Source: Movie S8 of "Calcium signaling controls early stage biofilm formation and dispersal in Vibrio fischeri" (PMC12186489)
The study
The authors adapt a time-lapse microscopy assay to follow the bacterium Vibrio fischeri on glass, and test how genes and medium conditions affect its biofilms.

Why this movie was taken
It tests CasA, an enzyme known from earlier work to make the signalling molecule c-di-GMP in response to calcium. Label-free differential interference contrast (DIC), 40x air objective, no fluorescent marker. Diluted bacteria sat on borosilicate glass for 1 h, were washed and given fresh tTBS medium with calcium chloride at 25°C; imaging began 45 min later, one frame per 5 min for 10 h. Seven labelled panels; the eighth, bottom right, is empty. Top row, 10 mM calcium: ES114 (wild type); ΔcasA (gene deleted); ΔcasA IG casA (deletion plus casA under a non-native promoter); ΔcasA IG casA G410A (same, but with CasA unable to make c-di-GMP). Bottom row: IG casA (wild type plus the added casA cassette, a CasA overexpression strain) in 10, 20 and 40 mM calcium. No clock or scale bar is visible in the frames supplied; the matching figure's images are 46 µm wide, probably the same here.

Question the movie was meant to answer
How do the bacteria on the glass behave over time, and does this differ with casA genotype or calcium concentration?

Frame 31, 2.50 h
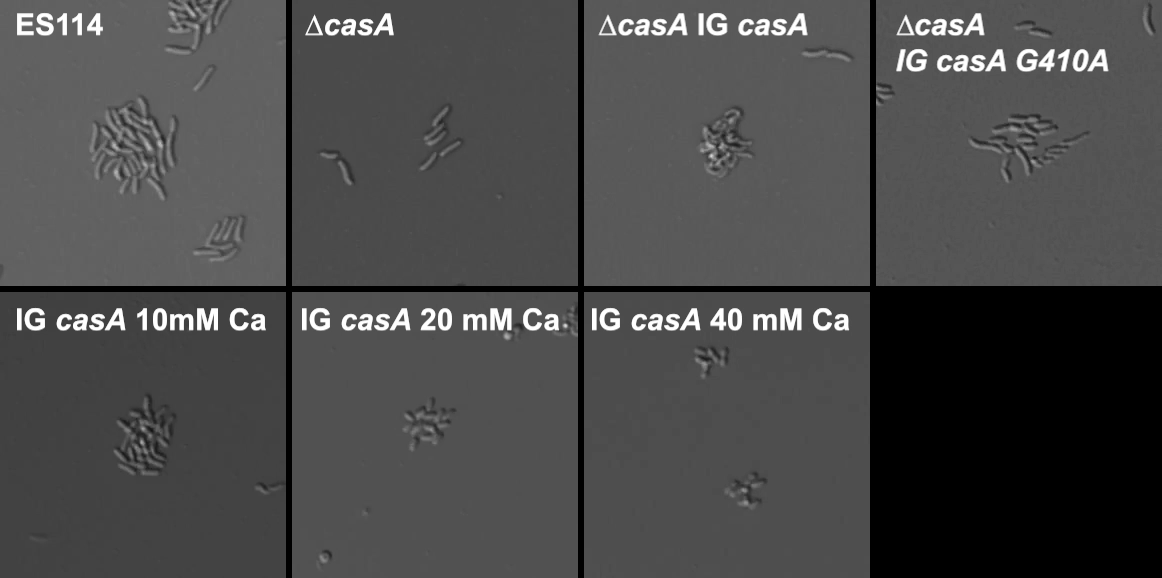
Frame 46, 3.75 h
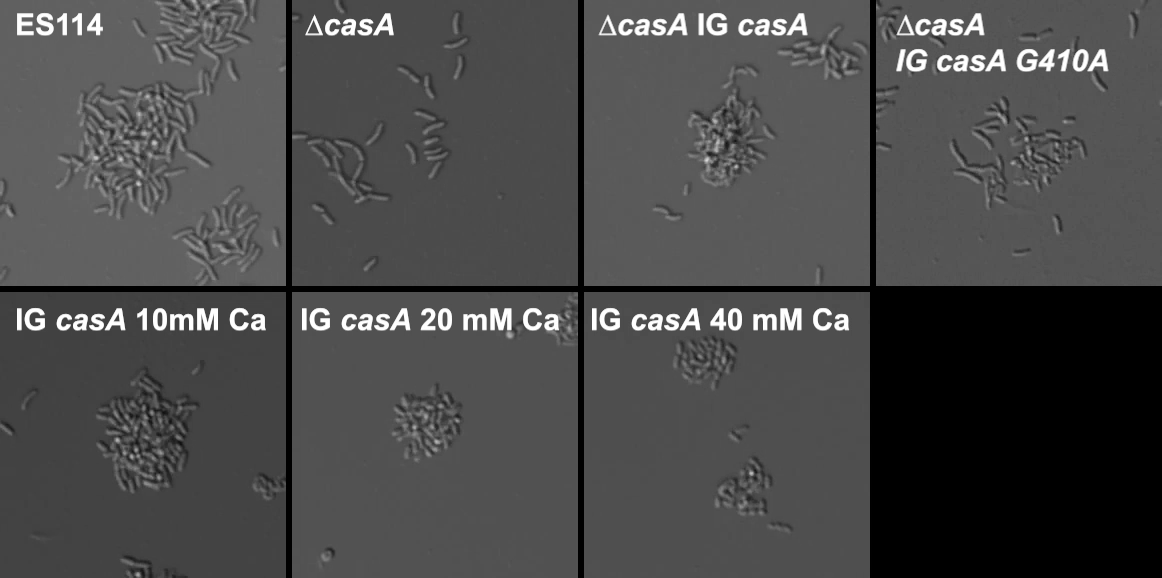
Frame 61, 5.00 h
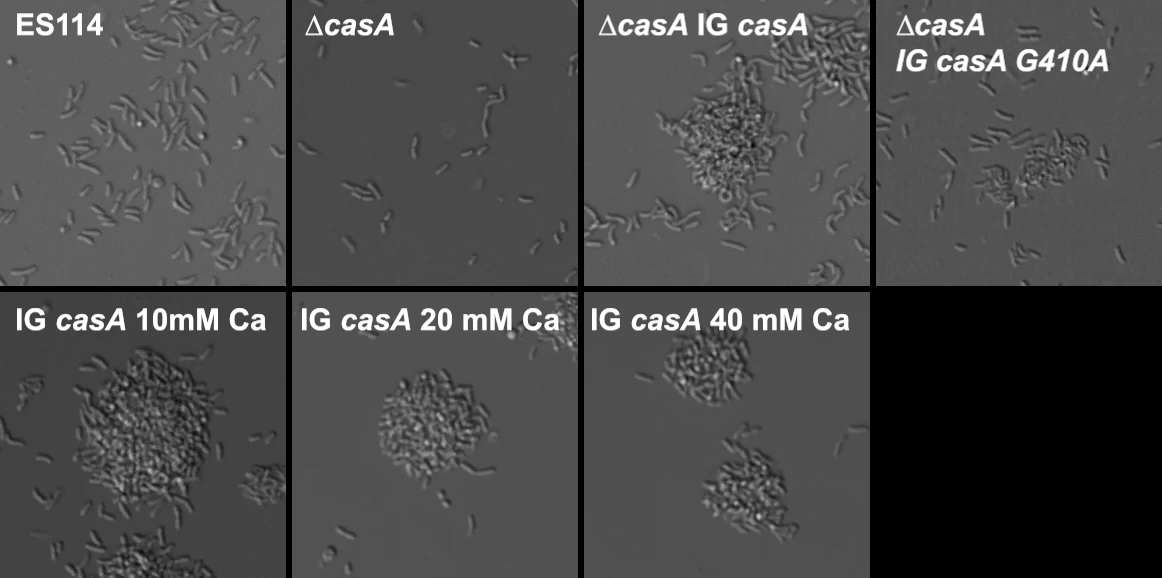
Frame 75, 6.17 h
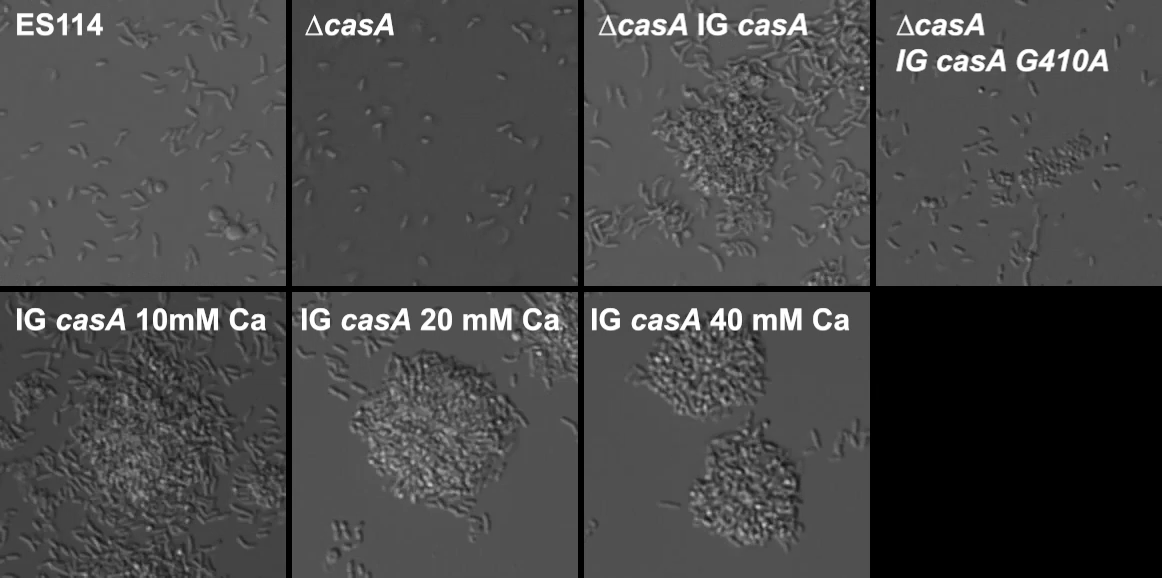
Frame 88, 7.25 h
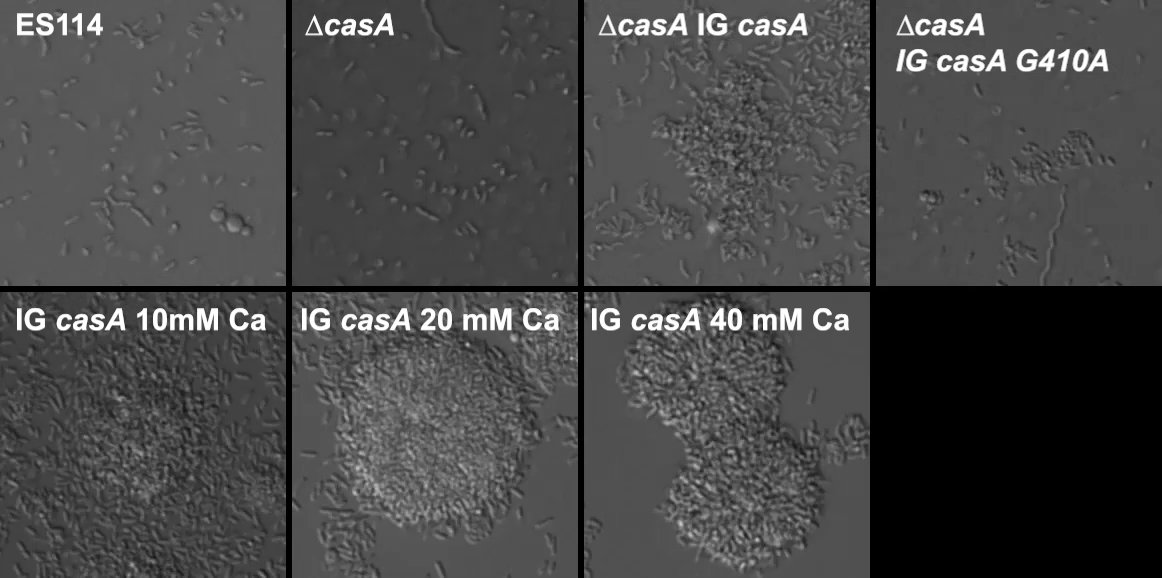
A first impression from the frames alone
Neighbouring wild-type sheets lose cells together within one 5 min step. Frames: sheets that loosen from about 4.33 h are still crowded at 4.83 h, but by 5.00-5.08 h they are scattered rods with bare glass between them. Loss from several groups at once is faster than slowed division could explain. Inference: the cells may switch on motility or cut an adhesin together once oxygen, a nutrient or a signal crosses a threshold. A flow or stage disturbance could mimic this, although ΔcasA and G410A release at other times.

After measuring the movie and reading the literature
Bacterial groups abandon the glass together within minutes
About five hours in, neighbouring patches of wild-type Vibrio fischeri on glass lose many of their cells between pictures taken five minutes apart; this is real, and it is the rapid coordinated dispersal that the source paper already reports in its abstract and plots.

What causes the release was not tested: nobody measured oxygen, nutrients, swimming or adhesins here, and flow was not tracked. What can be seen is the release itself.

Wild-type Vibrio fischeri grows on glass as loose, mostly single-layer sheets that spread and then let go. In the ES114 panel, cell-covered area fell 39% between frames 60 and 61, with 35-44% lost in each image quadrant. Of five regions scored, three had their largest drop at that step; a fourth split its loss over frames 61 and 62, and the sparse left edge peaked later. Two of the three touch each other, so 'neighbouring sheets together' rests on few independent groups in this panel. Rods that stay are resolved with bare glass between them, and the image moved about 1 px, so a focus or stage jump is unlikely.

It repeats. With S8 included, 9 of 9 ES114 panels in 10 mM calcium, from six movies, lose 39-75% of their area around 4.6-5.5 h. A single 5 min step takes 35-43% in six of them but only 24-26% in three, and the quadrants drop at one frame in five of nine. Four of four CasA-overexpressing panels never drop. The paper's same-day curves show strains releasing at different times, which argues against a shared knock to the stage.

The source paper already says this. Its abstract reports a 'rapid (less than 10 min) coordinated dispersal event' near 5 h, a section carries it in the title, and Figs 2, 3, 4, 6 and 8 plot 15-25 biofilms per condition collapsing. It also tests some of the first reader's ideas: a strain without the three known autoinducers still disperses, and LapG, LapV, cellulose and SYP are not required. The authors favour a timed fall in c-di-GMP. Oxygen, nutrients, another adhesin and motility remain possible; support comes only from other species or assays.

One lead is left. The strain with no CasA also loses half its attached area in one step at frame 53, while the text mentions only small groups detaching. That would mean the cue does not need CasA. It is one noisy panel with similar drops later, and the supplementary plots show at most a tiny hump. Scoring all five ΔcasA fields for simultaneous loss would settle it. As submitted, the finding is real and already published.

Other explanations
1) Flow, vibration or stage disturbance, about 5%. Missing test: beads or fast frames; cannot be run. Against: strains recorded on the same date release at different times, for example 2024.08.07, AI-null about 4.8 h and ES114 about 5.1-5.4 h, and 2024.08.23, ΔbcsA and the triple mutant before ES114; S2 panels step at frames 60, 62, 62, 64, 66; registration shift 1.3 px. A local disturbance of one well remains conceivable but not across 9 of 9 panels.
2) Focus drift, exposure or splice, under 3%. For: sharpness falls at the step and ES114 mean brightness drifts. Against: bare glass between resolved rods, no repeated frames, 15-25 biofilms behave alike in the paper.
3) Slower division or gradual loosening alone, under 3%. For: sheets do flatten and loosen from frame 54. Against: 39% of area lost in one step.
4) Passive loss of calcium-bridged adhesion, about 5%. For: EGTA releases cells. Against: forced CasA expression prevents release in the same medium; free calcium over time is not measured.
5) Motility switch versus adhesin loss: not separable. Background blur, an unvalidated proxy for swimmers, went the other way (0.58 to 0.46).

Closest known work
Nearest: PMC12186489 (source, opened): same event, strain and movie, stated and plotted; nothing in the submitted observation is new beyond it. 
PMC7768729 (opened in passages): V. cholerae dispersal on glass needs signalling, LapG/RbmB matrix digestion and swimming with reorientation. Same kind of event; different species and timing, and V. fischeri here is largely LapG-independent.
PMC2677461 (opened in passages): P. aeruginosa aggregates and attached biofilms disperse on carbon, nitrogen or oxygen limitation, almost at once under nitrogen gas. Analogy only.
PMC8576532 (opened in passages): CasA restrains V. fischeri motility in calcium; no dispersal movie.
PMC6872173 (abstract only): autoinducers control V. cholerae dispersal, unlike here.

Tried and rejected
Stage jump or drift, focus loss and repeated frames do not explain the drop. Whole-stage disturbance is contradicted by staggered same-day strains. My first wording, that several groups drop together ten or more times above noise, is narrowed to 3 of 5 regions, two of which touch. My first ΔcasA quadrant range (three of four, 35-75%) was wrong; it is four of four, 36-75%, at that crop. Background blur for swimmers: no rise, not validated, not counted. Later dips near frames 79-83 are brief comings and goings of cells plus some focus change; not pursued. Oxygen-driven release searches found analogies only.

